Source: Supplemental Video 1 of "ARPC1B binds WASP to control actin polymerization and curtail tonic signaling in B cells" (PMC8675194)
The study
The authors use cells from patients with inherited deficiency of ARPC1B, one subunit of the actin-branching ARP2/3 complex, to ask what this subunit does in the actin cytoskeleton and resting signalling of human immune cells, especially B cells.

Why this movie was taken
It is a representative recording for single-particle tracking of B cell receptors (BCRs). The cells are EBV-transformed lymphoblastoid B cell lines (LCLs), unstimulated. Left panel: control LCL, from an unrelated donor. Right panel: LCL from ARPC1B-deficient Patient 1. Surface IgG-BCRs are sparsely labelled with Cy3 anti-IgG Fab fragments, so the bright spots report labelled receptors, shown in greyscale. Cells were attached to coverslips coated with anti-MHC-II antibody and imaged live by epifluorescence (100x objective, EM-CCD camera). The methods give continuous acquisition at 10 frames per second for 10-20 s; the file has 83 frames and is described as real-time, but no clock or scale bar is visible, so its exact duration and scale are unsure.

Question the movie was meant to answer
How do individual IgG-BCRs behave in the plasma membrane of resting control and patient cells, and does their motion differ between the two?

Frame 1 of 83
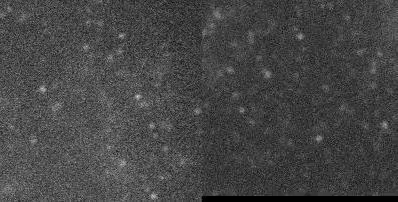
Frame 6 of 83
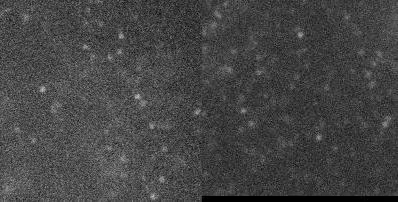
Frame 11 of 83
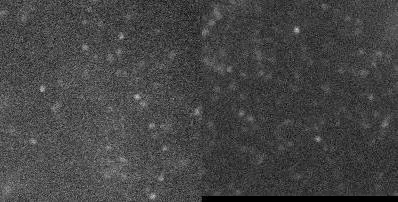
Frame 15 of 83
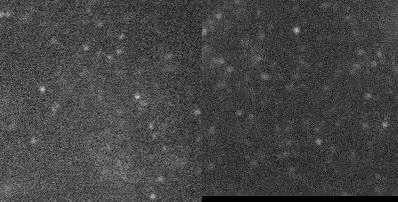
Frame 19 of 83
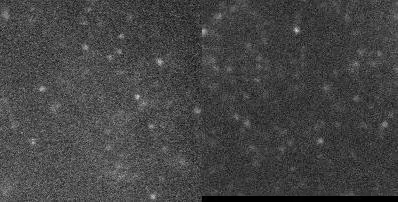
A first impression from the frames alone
IgG-BCRs keep the same site less often in the ARPC1B-deficient cell, across the whole field. Frames and earlier note measurements: about 68% of control spots but 44% of patient spots had a spot at the same place five frames later, and 61% against 37% after twenty frames. Every control quarter exceeded every patient quarter, and the order held at each brightness cutoff. The curves drop early and then nearly level off in both cells. Inference: losing ARPC1B may mainly reduce the share of receptors that are held, without speeding up every receptor, while a rigid minority remains. Other work allows either direction: actin disruption frees resting BCRs, but ARP2/3 inhibition slows BCRs in antigen-activated cells. This is one cell per genotype, from unrelated donors.

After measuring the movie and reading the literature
Antigen receptors stay put less without ARPC1B
In one movie of two resting B cells, a smaller share of antigen-receptor spots stays in place in the cell lacking the actin-branching subunit ARPC1B than in the control cell, which is what the source paper already reports from more than 20 cells.

B cell receptors in a resting cell are partly held in place by the actin mesh under the membrane. The first reader saw that labelled IgG receptors in the ARPC1B-deficient cell are less often found again at the same place. For these two cells, one per genotype, that is correct. With independent detection, 64% of control spots and 42% of patient spots were matched five frames later and 58% against 34% after twenty, with about 1% expected by chance and the same order at four of four cutoffs. The bootstrap difference at twenty frames is 0.06 to 0.40.

Cause cannot be tested in this movie: there is no second cell, rescue, inhibitor recording or label-only coverslip. Image artefacts are a poor explanation. The control is the noisier panel and drifts slightly more, and the gap survives noise matching, brightness matching and a measure without detection. Simulated movies with known static shares are ordered correctly.

Several measurements are weaker or point elsewhere. By tracks, 29 of 54 are held in control and 25 of 68 in the patient, p = 0.07. The number of held sites is about equal, 34 against 32; the patient mainly has more mobile tracks, 43 against 25. So the movie shows a smaller held share, not clearly fewer held receptors. Quarter by quarter, the reader's perfect separation fails at lag twenty.

The reader's idea, a lower held share without a general speed-up, is half supported. Jump fits give a slow share of 0.84 against 0.61 with almost the same slow step, but mobile steps also tend to be larger in the patient.

The source paper already makes the point and cites this movie. It states that IgG receptors are more often free than confined without ARPC1B, with similar confinement area. Figure 3H plots about 60% against 45% confined from more than 20 cells, and Figure 3F shows that CK-666 raises diffusion. Supplemental Figure 3A shows no significant change in confinement diameter. Earlier, latrunculin was found to double the free share in resting mouse B cells, but also to widen confinement; during activation ARP2/3 inhibition instead slows receptors.

One question lies outside the paper: are held receptors released sooner? The direct test does not support it. Held sites were re-occupied after twenty frames in 20 of 28 control and 19 of 28 patient cases, and after forty in 18 of 26 and 14 of 25. The finding is real but restates the authors' own result.

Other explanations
1. Noise, brightness or detection: persists after noise and top-N matching and without detection. About 3%.
2. Drift or focus: drift works against the effect; mean spot widths similar. About 3%.
3. More coverslip-bound or aggregated label under the control: held and mobile spots have similar brightness (control 17.1/18.3, patient 13.6/14.8), against large aggregates; single stuck Fabs remain possible. Similar held-site numbers (34 vs 32) do not favour an excess in control but would fit equal stuck label in both. Untested. About 10%.
4. Different numbers of visible mobile receptors (surface level, labelling, focus, area of contact) on an equal held set: fits 34 vs 32 held sites and 25 vs 43 mobile tracks. Cannot be separated from released receptors in one pair. About 20%.
5. Donor, EBV-line or cell-to-cell variation: Fig 3H control cells range from about 23 to 90% confined (read off the plot), so one pair could differ by chance; CK-666 in LCLs and IgM-BCR data in patients argue against it as the whole story. About 20%.
6. Uniform speed-up of all receptors: slow step width and held radius barely change. About 5%. Rivals overlap and need not sum to one.

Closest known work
PMC8675194 (source, opened): same movie, same conclusion with many cells; nearest result, leaving nothing established as new.
PMC4327415 (opened in passages): resting mouse B cells on anti-MHC-II, same MSS method, >75% confined; latrunculin about doubles the free share. Differs: confinement area and both D values also rise, and ARP2/3 is not the target.
PMC6978525 (opened in passages): during activation CK-666 and N-WASP loss raise the low-mobility share (over 60% vs 40%), the opposite direction. It cites Treanor et al. on resting BCRs; that paper was not found or opened.
PMC6591008 (search hit only, not opened): ARP2/3 in BCR microcluster coalescence.

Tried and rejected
Rejected as explanations: repeated or spliced frames, saturation, drift, unequal noise, unequal brightness, chance overlap, detection cutoff, a few bright static spots.
Tested and not supported: shorter lifetime of held sites. The a check script stopped with an error after the cutoff-5 counts, so its Fisher tests on lifetimes and its cutoff-6 run were not obtained; the counts are reported as they stand.
Inconclusive: matching Fig 3G tracks to the movie by eye; jump fits after noise matching, only 37-38 tracks. Physical D not calculated because the movie's pixel size is unknown.

